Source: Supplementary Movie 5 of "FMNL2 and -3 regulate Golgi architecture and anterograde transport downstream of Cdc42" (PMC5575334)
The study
Formins of the FMNL family are actin assembly factors, known from earlier work on the moving cell edge. The authors express tagged FMNL proteins in cultured cells, or remove FMNL2 and FMNL3, and examine where these proteins are found and whether they have roles inside the cell, including at membrane-bound organelles.

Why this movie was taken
It is part of the description of where FMNL3 is found in living cells. A B16-F1 mouse melanoma cell, migrating on laminin, transiently expresses FMNL3 tagged with EGFP at its C-terminus; no other expressed protein is mentioned for this movie. Left panel: widefield (epifluorescence) image of FMNL3-EGFP, shown in grey, brighter where there is more signal. Right panel: phase contrast of the same field. No separate organelle marker is shown. The printed clock (minutes:seconds) runs from 00:00 to 05:19 over 57 frames, about 5.7 s apart if evenly spaced. Scale bar 10 µm.

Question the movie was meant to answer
Where in the cell is FMNL3-EGFP found, and how does its distribution change over time?

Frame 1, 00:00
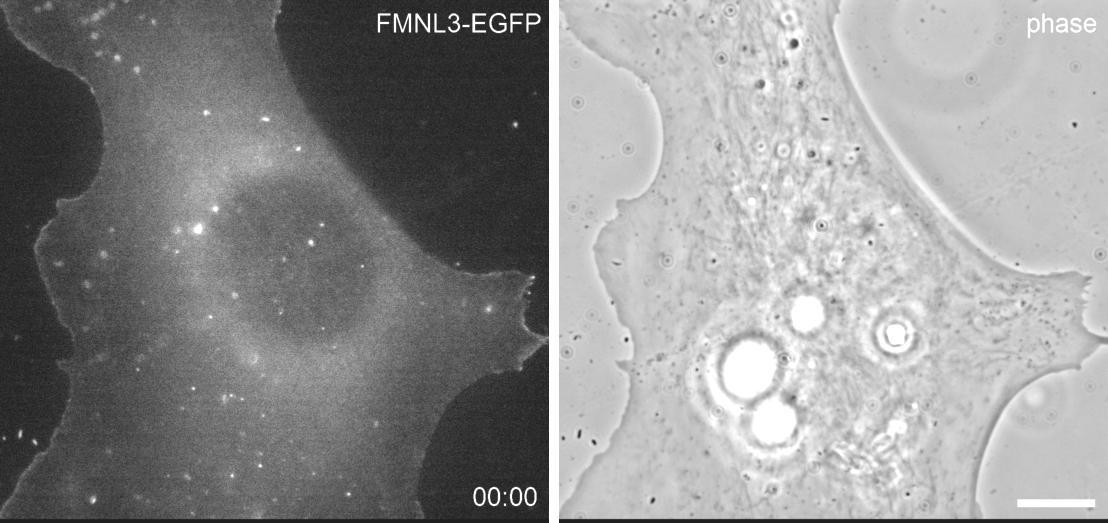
This B16-F1 melanoma cell, spread on laminin, moves by polymerising actin against its front membrane, and FMNL3 is one of the formins that can nucleate and elongate those filaments. In other work, FMNL formins are autoinhibited in the cytosol, opened by Rho-family GTPases such as Cdc42, and helped onto membranes by N-terminal myristoylation. The C-terminal EGFP leaves that N-terminus free. The movie asks which membranes FMNL3 occupies, at the edge or inside, and how long it stays.

At the start, FMNL3 is in three pools. Most is diffuse in the cytoplasm, stronger around the nucleus, where the cell is probably thicker, and weaker over the nucleus, suggesting it is largely excluded. A second pool lines the plasma membrane as a thin rim on the left margin and the small right-hand lobe, but hardly on the long, smooth concave edge, so recruitment is local. The third is scattered puncta, brightest beside the nucleus. These could be vesicles or protein clusters; without an organelle marker, their identity is open, and similar spots outside the cell warn that some may be debris. The large phase-bright bodies, probably vacuoles or droplets, carry no clear FMNL3 coat. Motion cannot yet be judged.

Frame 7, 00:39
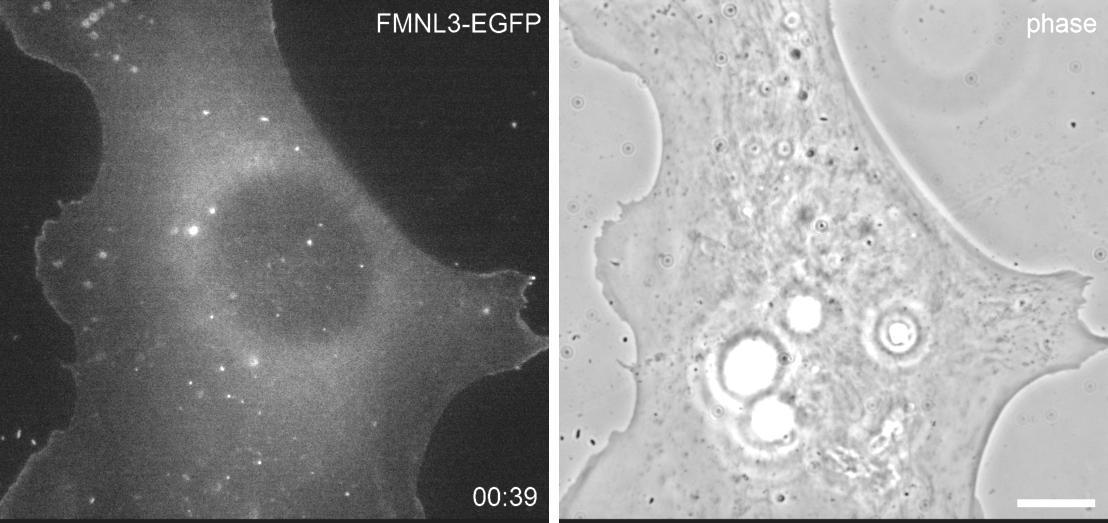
FMNL3 stays in the same three pools over these 39 s, but its puncta are of more than one kind. Several small, sharp ones over and around the nucleus hold exactly the same position relative to specks on the bare substrate, and some coincide with dark specks in phase, so they are probably particles on the glass beneath the cell, not FMNL3 carriers. Others clearly move. In a small group below the nucleus, one spot leaves its neighbours and shifts about 4 µm toward the nuclear region after 00:20. That directed shift fits a vesicle carried by a motor or pushed by actin, though the link is uncertain across the 14 s pause before this frame.

The brightest structure beside the nucleus and one at the lower nuclear border each show a dim centre in early frames, as expected for protein coating a small vesicle; their compact look now could be a focus change.

The left lobe keeps its FMNL3 rim while its edge becomes more finely jagged with almost no net advance, so recruitment there does not require fast protrusion. The flank below it pulls back by about 1 µm, drawing a small projection into a thin strand, and the rim there fades.

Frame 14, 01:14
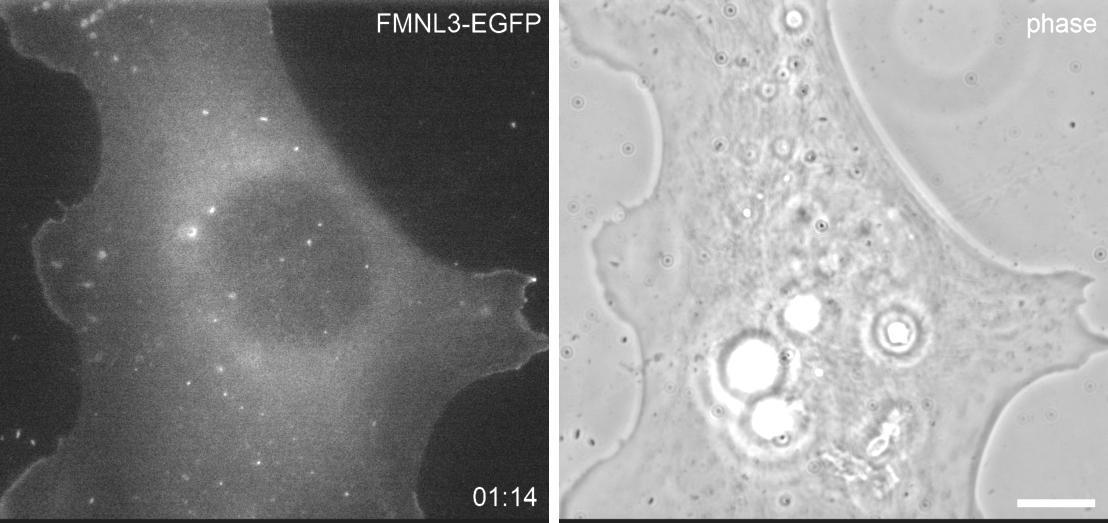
FMNL3 now looks like a coat on the surface of at least two round compartments near the nucleus, each about 1 µm across, and the two behave differently. The brightest structure beside the nucleus, compact at 00:39, shows a dim centre by about 01:09 and a clear ring at 01:14, so a membrane vesicle fits better than a solid cluster. The structure at the lower nuclear border opens into a ring around 00:59, then loses more than half its contrast by 01:14, when only a faint ring remains.

The dimming could mean FMNL3 leaving the membrane, or the vesicle moving out of focus. Nearby small puncta stay sharp, but phase granules also change in contrast, so a focus shift could contribute to both changes. Without a marker, endosomes or macropinosomes are only guesses.

At the left margin, the lobe becomes smoother and rounder with little advance and keeps its thin FMNL3 rim. The flank below it retracts by about another micrometre and now has no visible rim, so on neighbouring stretches of one margin FMNL3 stays where the edge holds and is lost where it withdraws.

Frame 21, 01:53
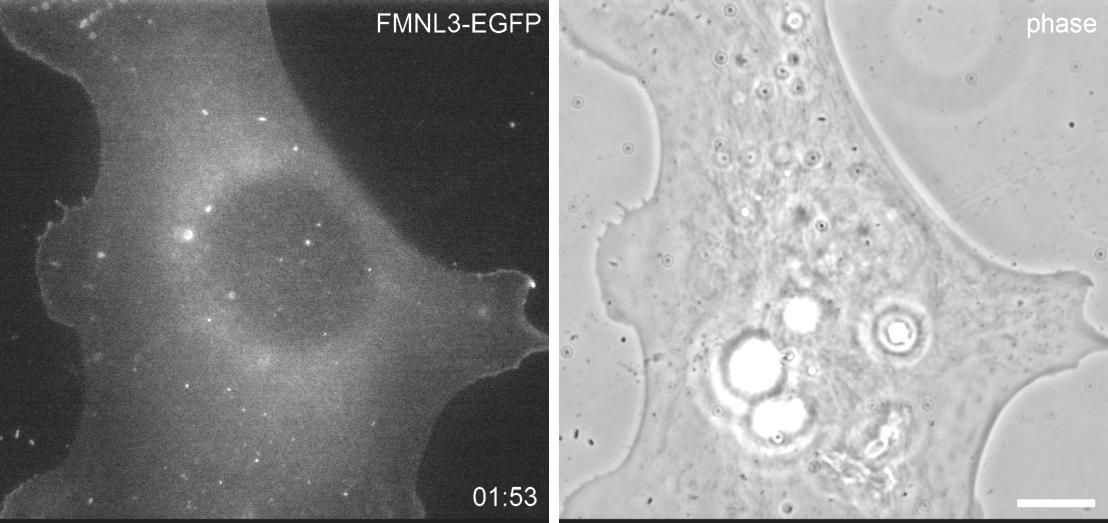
FMNL3 keeps its vesicle sites over this interval, but individual compartments change on a scale of seconds. The brightest one beside the nucleus, a ring at 01:14, looks compact by 01:23, briefly shows a dim centre again around 01:38, then closes. It could be a vesicle tilting or moving through focus, or one whose coat brightens; its signal sits near the top of the display range, which can hide a dim centre. The vesicle at the lower nuclear border, dim at 01:14, stays traceable as a faint ring, sharpens from about 01:33 and shifts about 1 µm along the border by 01:43. It therefore did not lose its coat completely, and it moves.

Below the nucleus, one punctum stays bright until 01:43 and is gone by 01:48, while a close neighbour remains sharp. That argues against a general focus shift and fits local FMNL3 release, vesicle fusion or rapid departure.

The cell's lower-left corner, beyond the flank, collapses inward by about 3 µm, and its bright FMNL3 rim thins to fragments. The left lobe mostly holds; its upper edge becomes spiky and pulls back slightly, with FMNL3 still along it. The spikes may be small actin bundles, but actin is unlabelled.

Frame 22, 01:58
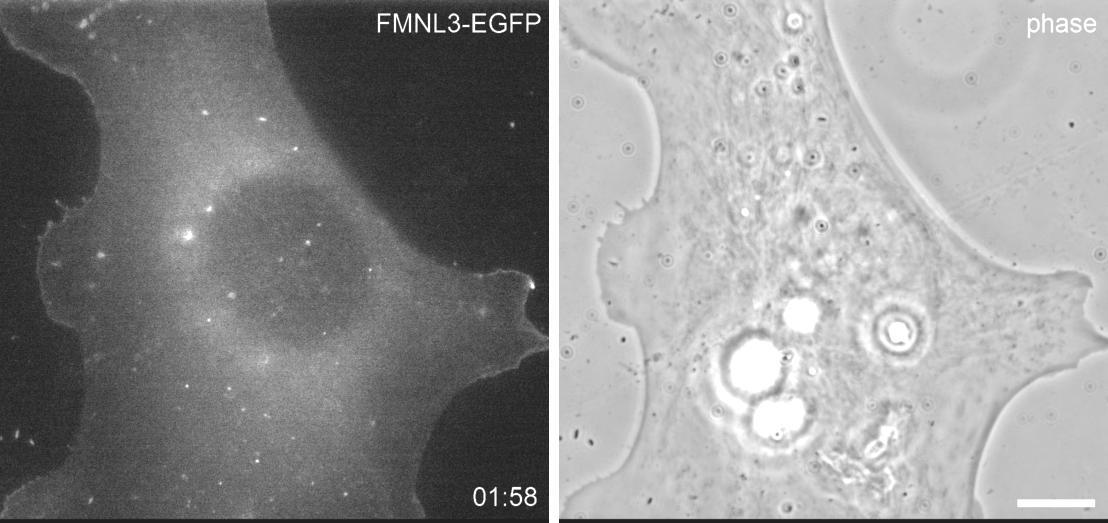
FMNL3 stays at the same membrane sites over these 5 s, with no clear vesicle transport. The brightest perinuclear compartment remains compact and the neighbouring puncta hold position; those that are true carriers are tethered or moving too slowly to detect in one step. The punctum lost by 01:48 has not returned.

At the lower nuclear border, the vesicle that shifted along the border by 01:43 keeps its new place and sharpens from a hazy patch into a faint arc. Part of its coat may be coming back into focus or recruiting FMNL3 again. In the left lobe, a faint streak becomes a rounder spot, probably a small carrier turning or shifting focus. Both changes are near the noise.

FMNL3 still lines the left lobe and its spikes, which neither extend nor retract measurably, so the rim continues without net protrusion.

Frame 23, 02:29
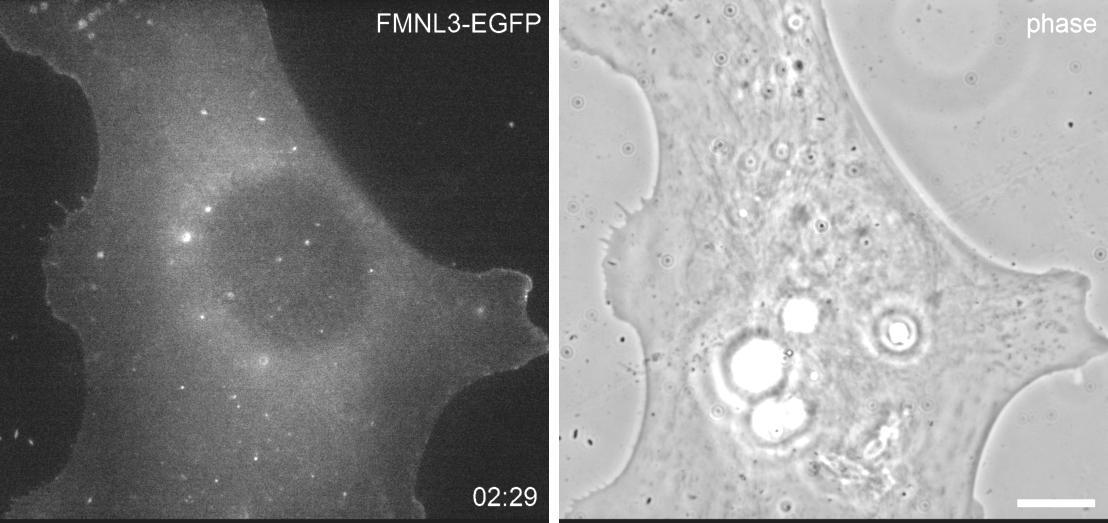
FMNL3 again outlines the vesicle at the lower nuclear border: the faint arc at 01:58 is now a closed, brighter ring about 1 µm across with a dim centre, in the same place. One vesicle that stayed put while its coat strengthened, or while it came back into focus, explains this most simply. The 31 s between these two frames were not recorded, so the order of changes is unknown. The brightest compartment beside the nucleus remains compact.

Below the nucleus, two FMNL3 puncta have moved from roughly 3 µm apart to little over 1 µm, if their identities are linked correctly across that gap. This fits small carriers moving within the cytoplasm, because specks on the substrate do not shift relative to one another, but it does not show docking or fusion.

The left lobe retracts by 1–2 µm, leaving more conspicuous spikes, perhaps retraction fibres. FMNL3 still marks parts of this edge, but more weakly. The lower-left corner withdraws about another 2 µm and has almost lost its rim, so FMNL3 lingers only partly on membrane that is pulling back.

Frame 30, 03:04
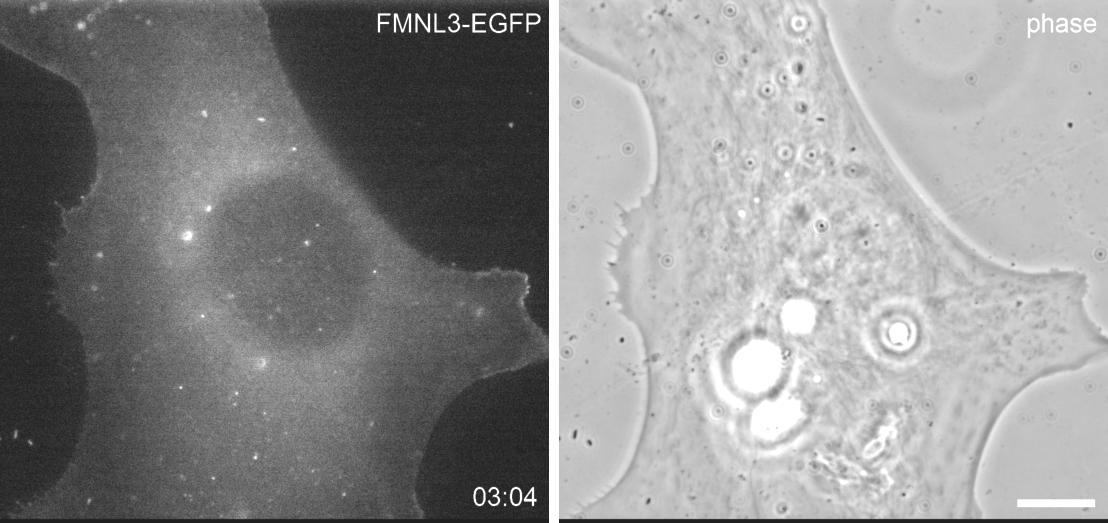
FMNL3 stays on its membrane sites while the coats on individual compartments keep rearranging. The brightest compartment beside the nucleus, compact at 02:29, shows a small, off-centre dim spot from 02:34 through much of the interval, so it is probably still a vesicle with an uneven coat rather than a solid cluster. The vesicle at the lower nuclear border goes from an even ring to a brighter, one-sided signal by 02:49 and stays asymmetric at 03:04. FMNL3 could be concentrating in one patch, or the vesicle could be tilting through focus. Neither travels measurably, arguing against sustained motor-driven transport here.

The paired puncta below the nucleus remain separate, so their approach has not led to visible fusion.

The left lobe keeps retracting, by roughly another micrometre, leaving a ragged margin of short spikes, and its FMNL3 rim breaks into patches no brighter than the cytoplasm behind. Across the bay, the edge of the cell's broad upper extension creeps outward by about half a micrometre with a continuous rim, and the right lobe keeps a strong rim with little advance. FMNL3 thus persists on edges that hold or advance and fades from the one that withdraws.

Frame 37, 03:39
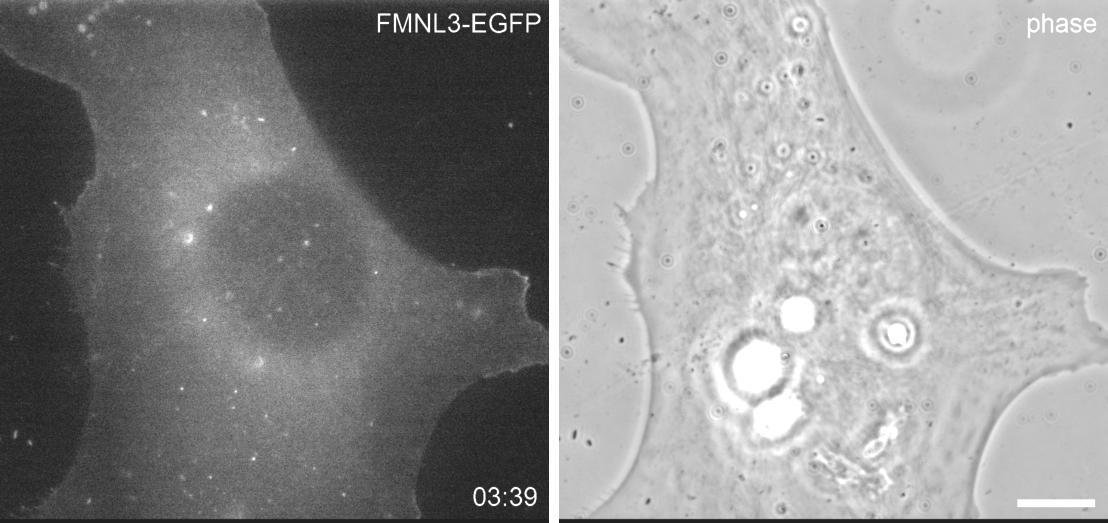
FMNL3 appears at a new site during this interval: a loose group of faint puncta emerges in the cytoplasm above the nucleus, between two bright puncta. It is first detectable around 03:09–03:14, clearer by 03:29 and still present at 03:39. One of the flanking puncta is probably a particle on the glass, and its steady brightness argues against a simple focus shift. FMNL3 was therefore recruited to small or tubular membranes there, or a cluster of carriers moved into the focal plane.

The brightest compartment beside the nucleus opens again into an uneven ring by 03:29–03:34, strengthening the case for a coated vesicle. It barely moves. Two faint spots behind the left margin fade almost completely between 03:29 and 03:39, through FMNL3 release or movement out of focus.

The cell is changing which edge advances. The left lobe retracts by about another 2 µm, drawing out thin retraction fibres, and its rim is nearly gone. Across the bay, the upper extension moves outward by about 1 µm behind an unbroken FMNL3 rim, probably driven by actin assembly. In other B16 cells FMNL3-EGFP likewise marks protruding lamellipodium tips (PMC5364437), so loss from the lobe probably reflects the end of protrusion there.

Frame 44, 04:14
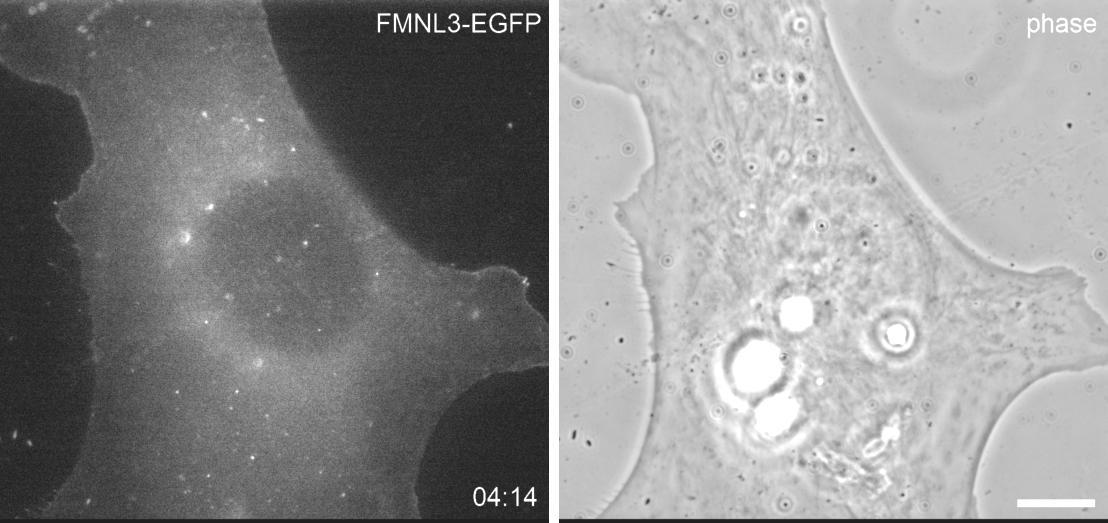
The cell's left lobe switches locally from retraction to protrusion, and FMNL3 goes with it. Its upper corner, ragged at 03:39, fills in around the distal spike by 03:59, advancing about 1 µm into a smooth point with a thin, continuous FMNL3 rim. The bay wall beside it and the upper extension also move outward, by about 1 µm and 1–1.5 µm, so much of this margin now advances together, with FMNL3 along it. The adjoining lower flank keeps retracting, by about 2 µm, trailing fibres with little FMNL3. Renewed actin assembly probably drives the advance, but whether FMNL3 promotes it or is recruited alongside is unclear. The rim loss at 03:39 is thus reversed at the corner only.

Inside, FMNL3 is more persistent. The brightest perinuclear compartment keeps an uneven ring with a dim centre, drifting by less than 1 µm, as expected for a tethered, coated vesicle. The new group above the nucleus has lasted about a minute and resolves into discrete puncta, favouring a stable cluster of small carriers over passing traffic. Phase-dense granules farther up rearrange without FMNL3 coats, so FMNL3 marks only selected organelles.

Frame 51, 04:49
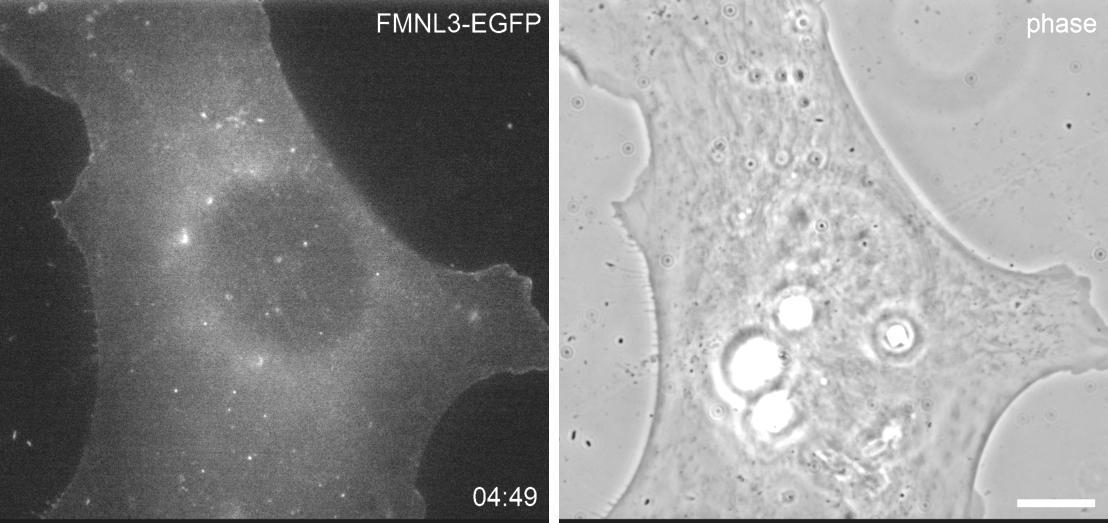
FMNL3 builds up further on the membrane group above the nucleus. Discrete puncta at 04:14 become a brighter, partly connected patch by 04:44–04:49, with their combined signal rising by well over half, while the flanking puncta look similar. Because the flanking one that is probably a particle on the glass keeps its brightness, more FMNL3 on clustered or tubular carriers fits better than a focus change, though tubules cannot be resolved here. Cytoplasmic signal at the upper nuclear border also becomes stronger and more granular from about 04:29, perhaps from more small carriers or thicker cytoplasm.

The brightest perinuclear compartment closes from an uneven ring into a compact spot by 04:24–04:29, then shows a small projection on one side from 04:39. That could be a bud, a tubule or a neighbouring vesicle; no separation or fusion is visible. The lower-border vesicle becomes one-sided again.

The left corner keeps its FMNL3 rim but gains little ground, so its renewed protrusion has largely stalled, while the flank below still carries short fibres. The upper extension goes on advancing, by about half to one micrometre, though its rim stands out less from the cytoplasm behind, perhaps because that region thickens.

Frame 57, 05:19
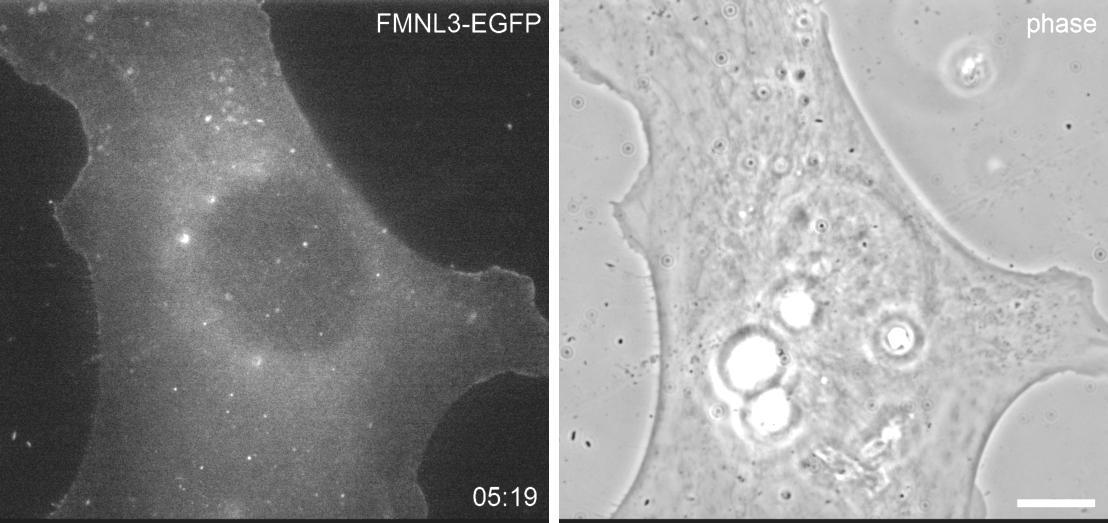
FMNL3 spreads across more of the carriers above the nucleus. The partly connected patch of 04:49 resolves into rounder puncta, and from about 05:04 new ones appear on its far side; by 05:19 the group reaches several micrometres farther from the nucleus. Vesicles may be dispersing, or resident membranes recruiting FMNL3. The separation into dots favours clustered vesicles over one tubule, though a local focus change could help reveal them.

A phase-dense granule in this region jumps nearly 2 µm toward the nucleus between 05:04 and 05:09, then almost stops, as expected for motor transport. Some new FMNL3 puncta lie close to such granules, which carried no coat at 04:14, but none clearly encircles one, so proximity alone does not show that granules have acquired FMNL3.

The brightest perinuclear compartment loses its projection by 04:59 and stays compact and in place, so stable budding is not supported. FMNL3 still lines the left corner and right lobe with little net advance. The upper extension, which had been moving outward for about two minutes, also stalls, and the left flank's fibres become less conspicuous.

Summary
FMNL3 is found in a diffuse cytoplasmic pool and on selected membranes, where formins are known from other work to nucleate and elongate actin. In this melanoma cell it forms a thin rim on parts of the margin, hardly on the long smooth concave edge, and marks moving puncta and vesicle-like rings; its signal is weak over the nucleus. Several sharp puncta that never move, including some over the nucleus, are probably particles on the glass.

The brightest compartment beside the nucleus alternates between ring and compact spot (ring at 01:14, compact at 01:53, uneven ring at 04:14, compact at 05:19). The lower-border ring dims by 01:14, shifts about 1 µm along the nucleus by 01:43 and is bright and closed at 02:29. From about 03:09, FMNL3 appears on a new group of puncta above the nucleus, which strengthens and spreads by 05:19.

Meanwhile the lower-left corner retracts early and the left lobe by about 6 µm, mainly after 01:58, both losing their rim and the lobe leaving probable retraction fibres. From about 03:00 the upper extension advances by about 3 µm with a rim. The lobe's upper corner re-protrudes by 03:59 with FMNL3, then stalls. The right lobe keeps its rim with little advance.

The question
FMNL3-EGFP is found in the cytoplasm, on parts of the plasma membrane and on intracellular structures, at least two of which look like coated vesicles about 1 µm across. The movie answers where it is partly. The edge rim is clear at 00:00, and on advancing membrane at 03:39 and 04:14; ring-shaped coats are best seen at 01:14, 02:29 and 04:14. Over time, the rim persists on edges that hold or advance and fades within a minute or two from those that retract. Some puncta move by micrometres, two rings persist throughout, and a new group appears between 03:09 and 05:19. The movie does not identify the organelles, show what FMNL3 does there, or fully separate recruitment from focus changes. Expression level could also influence the pattern.

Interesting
First, FMNL3 appears on a whole group of membranes within about two minutes, while a neighbouring particle on the glass keeps its brightness. A local signal, perhaps active Cdc42, could recruit it together, or carriers could gather there. I am confident of the appearance, not the cause. Related FMNL2 polymerises actin on secretory vesicles and aids their movement in other cells (PMC10037683), so FMNL3 might act similarly. Rab5, Rab7, Rab8 or LAMP1 markers, a Cdc42 sensor and fast confocal z-stacks would separate these.

Second, the same vesicles seem to gain and lose a ring. Coats may re-form in cycles, possibly with actin assembly, but focus, or brightness near the top of the display range, is an equally good explanation; confidence is low. Volumetric imaging with a membrane marker and an actin probe, plus FRAP, would test this.

Third, the rim weakens on the left lobe and lower-left corner as they withdraw and stays on the upper extension as it begins to advance, yet it is also strong on edges that stand still. FMNL3 may mark membrane licensed to protrude, for example by active Cdc42, rather than speed itself. Confidence is moderate in one cell. Edge tracking with a membrane dye, a Cdc42 sensor and a myristoylation mutant could test it.

